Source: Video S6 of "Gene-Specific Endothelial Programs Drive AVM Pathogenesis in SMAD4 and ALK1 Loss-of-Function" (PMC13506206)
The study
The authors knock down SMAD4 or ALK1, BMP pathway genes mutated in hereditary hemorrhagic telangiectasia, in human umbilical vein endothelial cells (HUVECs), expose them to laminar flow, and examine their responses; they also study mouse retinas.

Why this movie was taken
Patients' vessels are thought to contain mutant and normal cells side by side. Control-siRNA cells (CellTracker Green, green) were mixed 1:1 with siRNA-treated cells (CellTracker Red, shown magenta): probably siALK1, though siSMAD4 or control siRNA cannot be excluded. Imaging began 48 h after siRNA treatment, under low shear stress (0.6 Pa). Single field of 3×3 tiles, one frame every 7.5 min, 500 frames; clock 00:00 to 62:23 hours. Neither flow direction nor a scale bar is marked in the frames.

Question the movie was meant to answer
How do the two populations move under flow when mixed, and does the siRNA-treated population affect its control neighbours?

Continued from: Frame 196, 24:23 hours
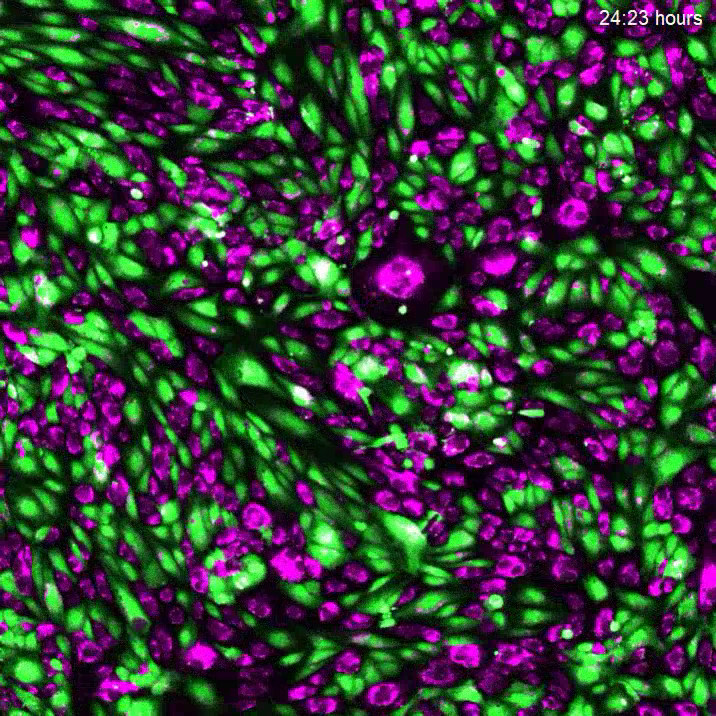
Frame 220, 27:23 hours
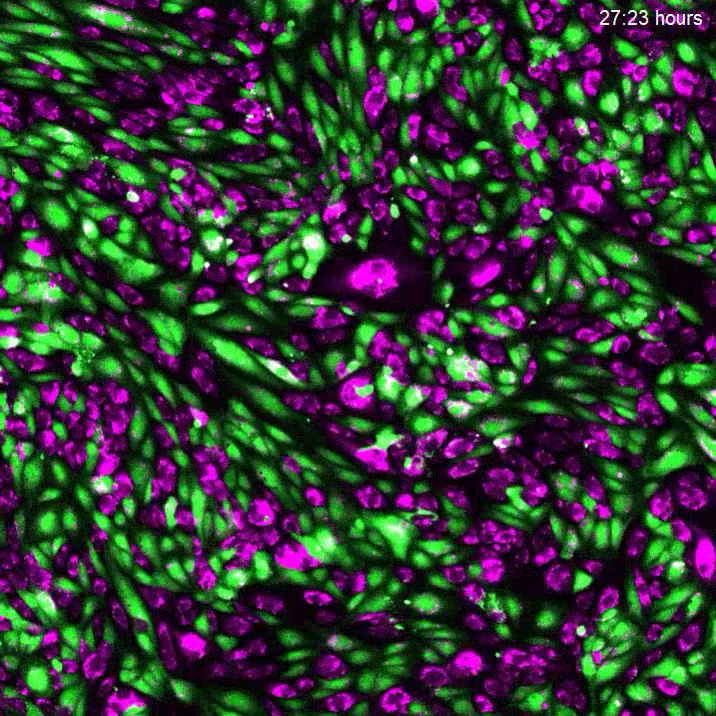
The monolayer is re-polarising along local axes, now including its most spread cells. The largest CellTracker Red cell keeps creeping toward the stream, and its thin margin changes from round to a long lens pointing that way, with the dense body inside. Control spindles beneath it come to lie along its lower edge, so margin and neighbours probably shape each other through junctional tension. A second large CellTracker Red cell, which rounded earlier, moves the opposite way and elongates within its own dark surround, again giving no shared heading.

In the oblique stream, the control spindle that had broadened lengthens again by 27:23 while still advancing beside the double-dyed body, so its rounding was a pause rather than lasting loss of polarity.

The control-cell arc over the mixed cluster breaks up by about 25:53. There, a pointed control cell retracts and sits in a notch of a rounding CellTracker Red cell. Engulfment is possible, but overlap is as likely. Sorting is still not evident.

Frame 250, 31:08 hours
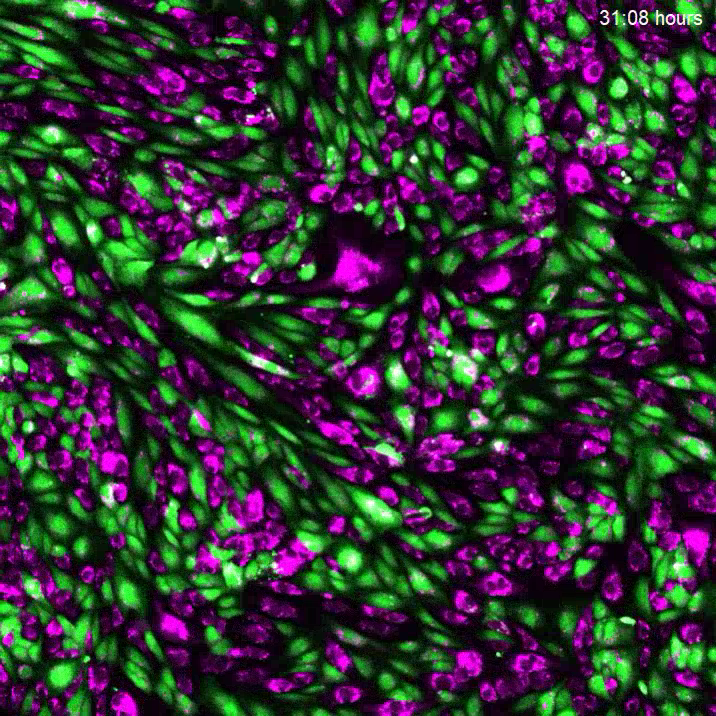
The monolayer is reorganising the mixed cluster around shared pulling points. By 29:15 cells of both origins taper toward a dark spot between the two largest CellTracker Red cells; from about 29:15 a pointed control cell and elongating CellTracker Red neighbours also converge lower in the cluster. Several compact cells between these foci become upright spindles by 31:08. Actomyosin tension through cadherin junctions probably orients them, so CellTracker Red cells can evidently respond to, and perhaps help generate, local pull.

The layer also loses a cell: the very bright control cell that had compacted beside the largest CellTracker Red cell blebs at 27:38 and has broken up by 28:08, probably by apoptosis, with surviving neighbours still beside its site. The largest CellTracker Red cell continues toward the oblique stream, its body becoming angular while its far margin draws in, consistent with rear retraction. The control spindle in the stream also keeps advancing and pulls ahead of the double-dyed body, so they were not a fixed pair.

The notched CellTracker Red cell closes into a round outline by about 30:30 as its control-dye inclusion fades from view; covering, departure or engulfment all remain possible. Long axes keep a moderate oblique lean, but no shared heading or sorting is evident.

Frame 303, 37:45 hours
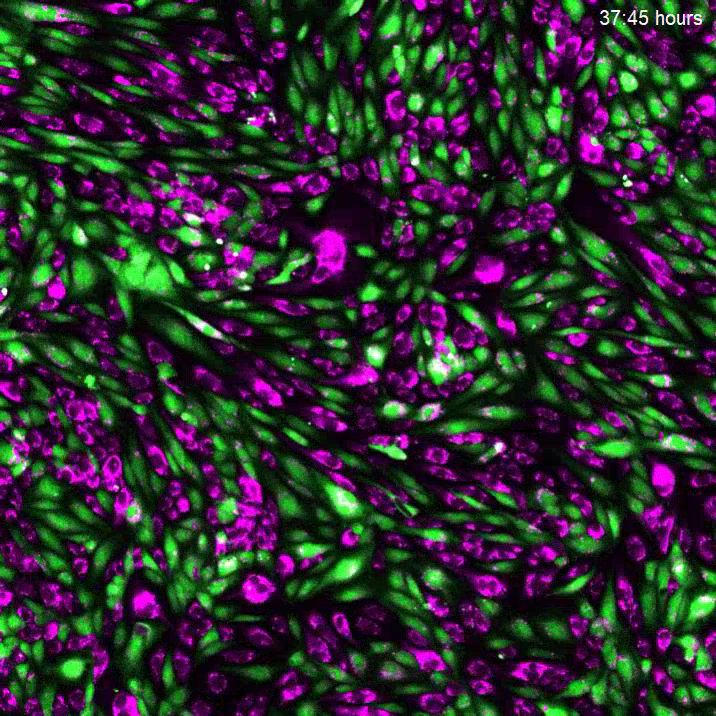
The monolayer is now moving more coherently along the oblique stream, and cells of both origins take part. The leading control spindle reaches the large control cells at the stream's upper end by about 35:30 and becomes hard to separate from them. The double-dyed body follows as a slender spindle, so it is probably a migrating cell rather than debris. A CellTracker Red cell farther down advances steadily the same way. Shared traction and junctional guidance could coordinate them, with shear perhaps favouring this heading.

The largest CellTracker Red cell moves the same general way, but its body turns upright by 33:23, across its travel, while the dim margin trails. Body shape is therefore an unreliable guide to heading. Small control cells largely occupy the dark tension focus behind it, suggesting the pull dissipated.

Large CellTracker Red cells near the opposite side of the field shift similarly, but another moves away from the stream. The bias is regional: cells in and around the stream share a heading, while several other regions show no net travel or a slight opposite one. Sorting remains unproven.

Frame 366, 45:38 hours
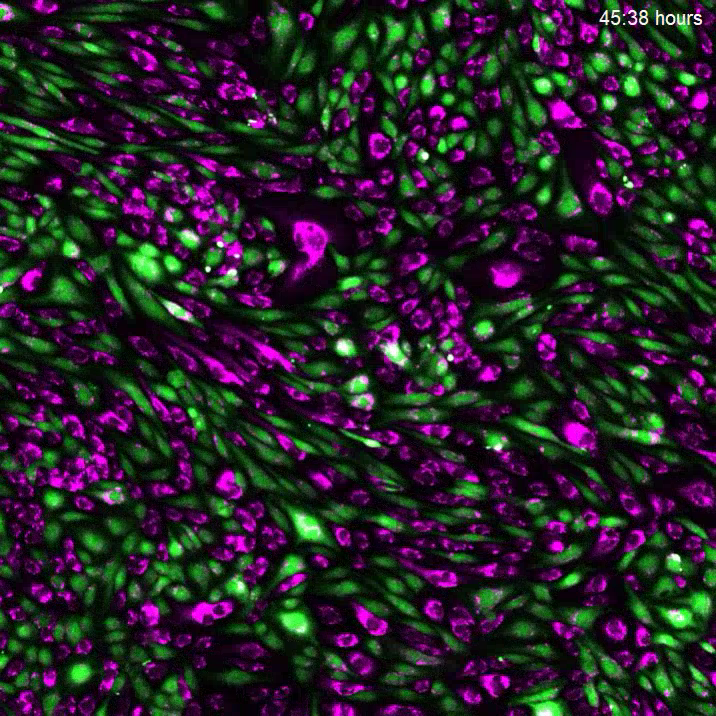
The monolayer is now migrating with a clearer regional heading, still without uniform alignment. In the oblique stream, two bright CellTracker Red cells stretch into long spindles and slide toward its upper end. The double-dyed spindle ahead of them reaches the large control cells there by about 42:00, then stops advancing, probably because they block its path. A large round CellTracker Red cell near the opposite edge crosses several cell widths toward the same side. Two bright control cells below the stream move that way too, though on a more downward path, while becoming compact or angular. Persistent traction, perhaps biased by shear, would fit, so the bias seen at 37:45 now looks stronger. Cell shape and heading remain separable.

A dense CellTracker Red patch beside those control cells strings out by about 41:45, then loosens into separate cells with control neighbours between them. Junction turnover and migration therefore outpace any lasting cohesion there, arguing against sorting.

The largest CellTracker Red cell lags, advancing little and ending comma-shaped with a trailing tail. Another haloed one drifts slightly the opposite way, so the heading is not universal, and knockdown effects remain unproven.

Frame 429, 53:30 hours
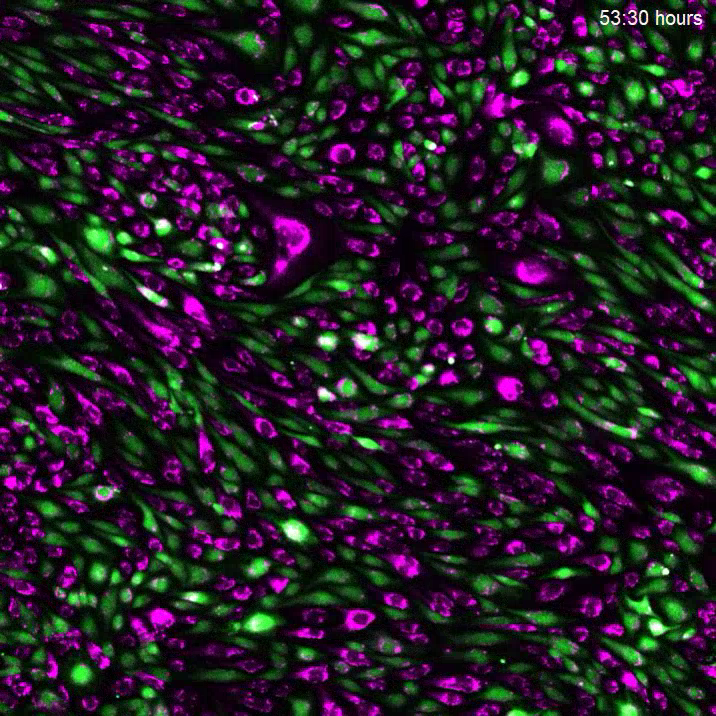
The monolayer keeps migrating persistently toward the side favoured since 37:45, and cells of both origins make the move. The large round CellTracker Red cell travels several more cell widths without elongating, and another, formerly in a dark surround, crosses obliquely the same way while control cells occupy much of the space it leaves. In the oblique stream, one of the two CellTracker Red spindles shortens into a compact wedge but keeps advancing, followed at the lower edge by a CellTracker Red cell that goes from compact to long and pointed by about 49:30. Polarity and traction therefore outlast changes in body shape, probably with shear biasing the heading.

Junctions must be turning over: of two stacked double-dyed cells, the lower slides past its partner. One bright control cell rounds and scarcely advances, whereas a second moves on and lengthens.

The largest CellTracker Red cell draws in its comma-shaped tail, becomes triangular and creeps forward; the other haloed one continues the opposite way. The CellTracker Red patch loosens further, again arguing against sorting.

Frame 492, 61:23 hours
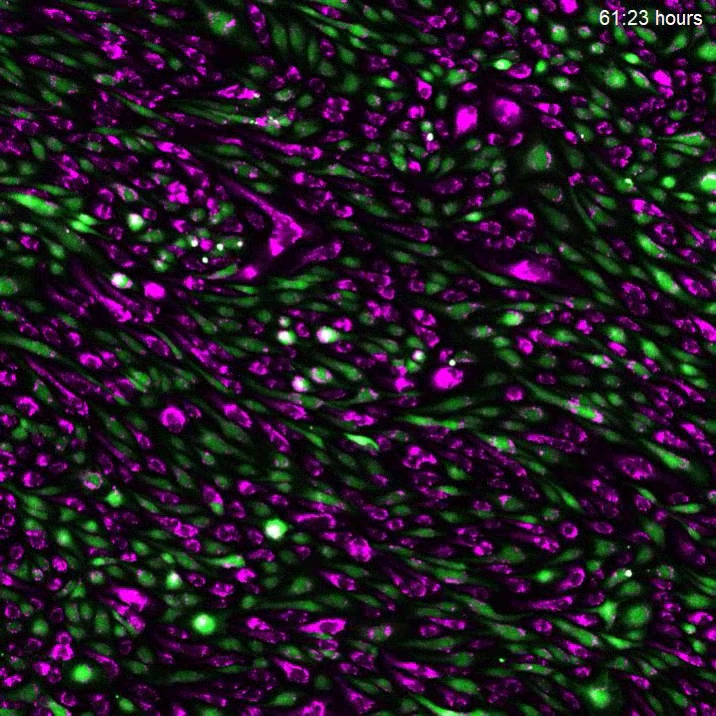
The monolayer keeps its directional migration, in cells of both origins, although speed and shape vary between neighbours. The large round CellTracker Red cell, the paired ones near the opposite edge and the double-dyed cells all advance. The bright control cell that had lengthened also keeps moving, then rounds by about 60:00; the long, pointed CellTracker Red cell below the oblique stream rounds while still creeping forward. A large control cell beside the mixed cluster does the reverse, stretching as it advances. Traction and heading thus persist through cycles of actomyosin contraction and spreading, in either population.

The largest CellTracker Red cell barely travels. Its triangular body draws out two long arms bordering the mixed cluster, probably because its anchored ends are pulled apart by neighbours moving past. The other haloed cell stalls and flattens into a wedge, so its opposite heading was not sustained.

Spindles now follow the oblique axis across more of the field, with both populations still interspersed. Drag on control neighbours remains unproven without an all-control comparison.

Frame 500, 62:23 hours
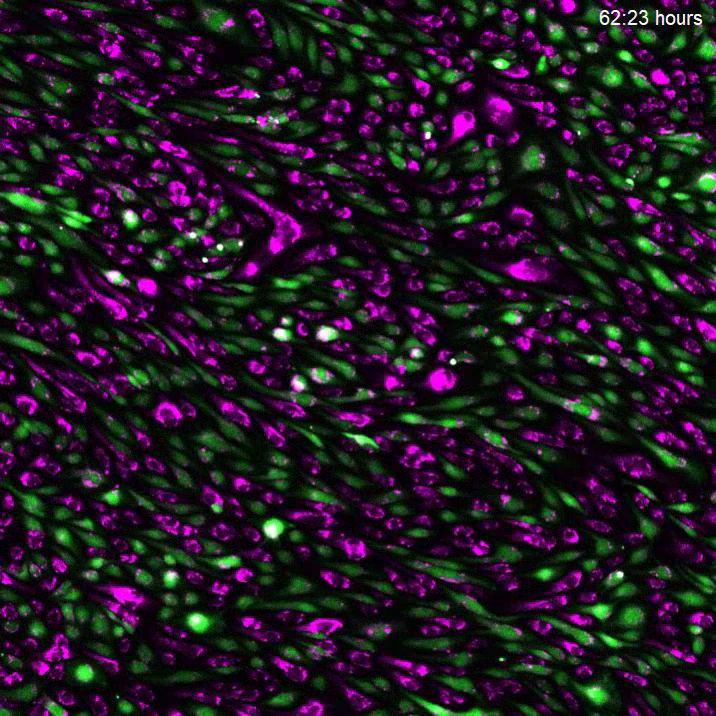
The monolayer ends the recording still migrating slowly, with junctions and adhesions probably turning over as cells pass. Over this last hour the large round CellTracker Red cell, the double-dyed cells and one bright control cell each advance by less than a cell width toward the favoured side, while another bright control cell hardly moves. One of the paired CellTracker Red cells draws a compact body into a teardrop with a pointed process aimed obliquely along that heading, suggesting renewed polarity. The largest CellTracker Red cell keeps its two arms, and the flattened wedge stays nearly stalled.

CellTracker Red now sits mostly as grains around dark nuclei, probably in vesicles, and similar grains mark many control cells. Transfer or debris uptake could explain the grains. The diffuse part of that signal was already present in control cells at 00:00 and is probably spectral overlap, so an apparently double-dyed cell need not be mixed in origin.

Both populations remain interspersed and motile without clear sorting. Whether treated cells alter their control neighbours needs tracking against an all-control mosaic.

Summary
A confluent endothelial sheet senses shear and reorganises through actin, adhesions and cadherin junctions, so each cell's movement depends on its neighbours. At 00:00 the two populations are finely interspersed, with mixed orientations. A brief broadening of control cells at 00:53 coincides with loose material vanishing; a smaller jump at the same time in both sister mosaics points to a protocol event, probably flow starting. Both populations then contract and respread by 04:38, as other endothelial work describes after shear onset. By 08:53 spindles of both origins form local streams, which break and reform, probably by junction turnover. Long axes acquire a moderate oblique lean by about 13:08 without a shared heading, and a few control cells break up (17:08, 28:08). A regional heading appears by 37:45, strengthens by 45:38 and then spreads across the field. Orientational order of control cells rises from 0.07 at the start to about 0.4 at 31:08 and 0.86 at 62:23. The sister mosaics end with nearly the same axis and heading, which supports flow setting both, although flow direction is unmarked.

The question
Partly answered. Of several hundred tracked cells per population, 50% of control and 60% of CellTracker Red cells move toward the favoured side at 36–40 h, and about 90% of both at 52–56 h. CellTracker Red cells turn slightly earlier, but they also outpace control cells in both sister mosaics, so dye or tracking bias could explain this. Same-type neighbours are no commoner than chance at the end, so there is no sorting. In other work SMAD4-depleted HUVECs align more under low shear, whereas ALK1 loss is reported to block elongation and polarisation (PMC10503796); no such block of migration or elongation is apparent here. Control cells align despite treated neighbours, but the movie cannot show whether those neighbours redirect, drag or slow them: the siRNA is uncertain (file order could even make this the all-control mosaic), upstream cannot be told from downstream, and an identified all-control mosaic with swapped dyes is needed.

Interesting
First, heading and shape separate: round cells travel far (45:38 to 61:23), and the largest CellTracker Red cell turned across its path by 33:23. Field-wide, the oblique lean came roughly a day before the shared heading, so choosing an axis and choosing a direction along it may be separate steps. I am fairly confident of the observation, less of its cause. Tracking Golgi–nucleus polarity alongside cell outlines, with flow reversal, would test it.

Second, a few very large, thin-margined cells keep bright dye and persist as neighbours rearrange. They may be senescent or polyploid, diluting dye little and acting as local obstacles. Size and persistence are clear; senescence is a guess. DNA content, p21, EdU and local neighbour-speed maps would test it.

Third, CellTracker Red becomes granular around nuclei by 31:08, with similar grains in many control cells by 62:23. This could mean vesicular sequestration plus transfer or debris uptake, perhaps from cells seen breaking up. The grains are clear; transfer is uncertain, because control cells already show a diffuse signal in that channel at 00:00, probably spectral overlap. Single-dye controls, genetically encoded nuclear labels, lysosome staining, dye swaps and conditioned-medium transfer would distinguish these.

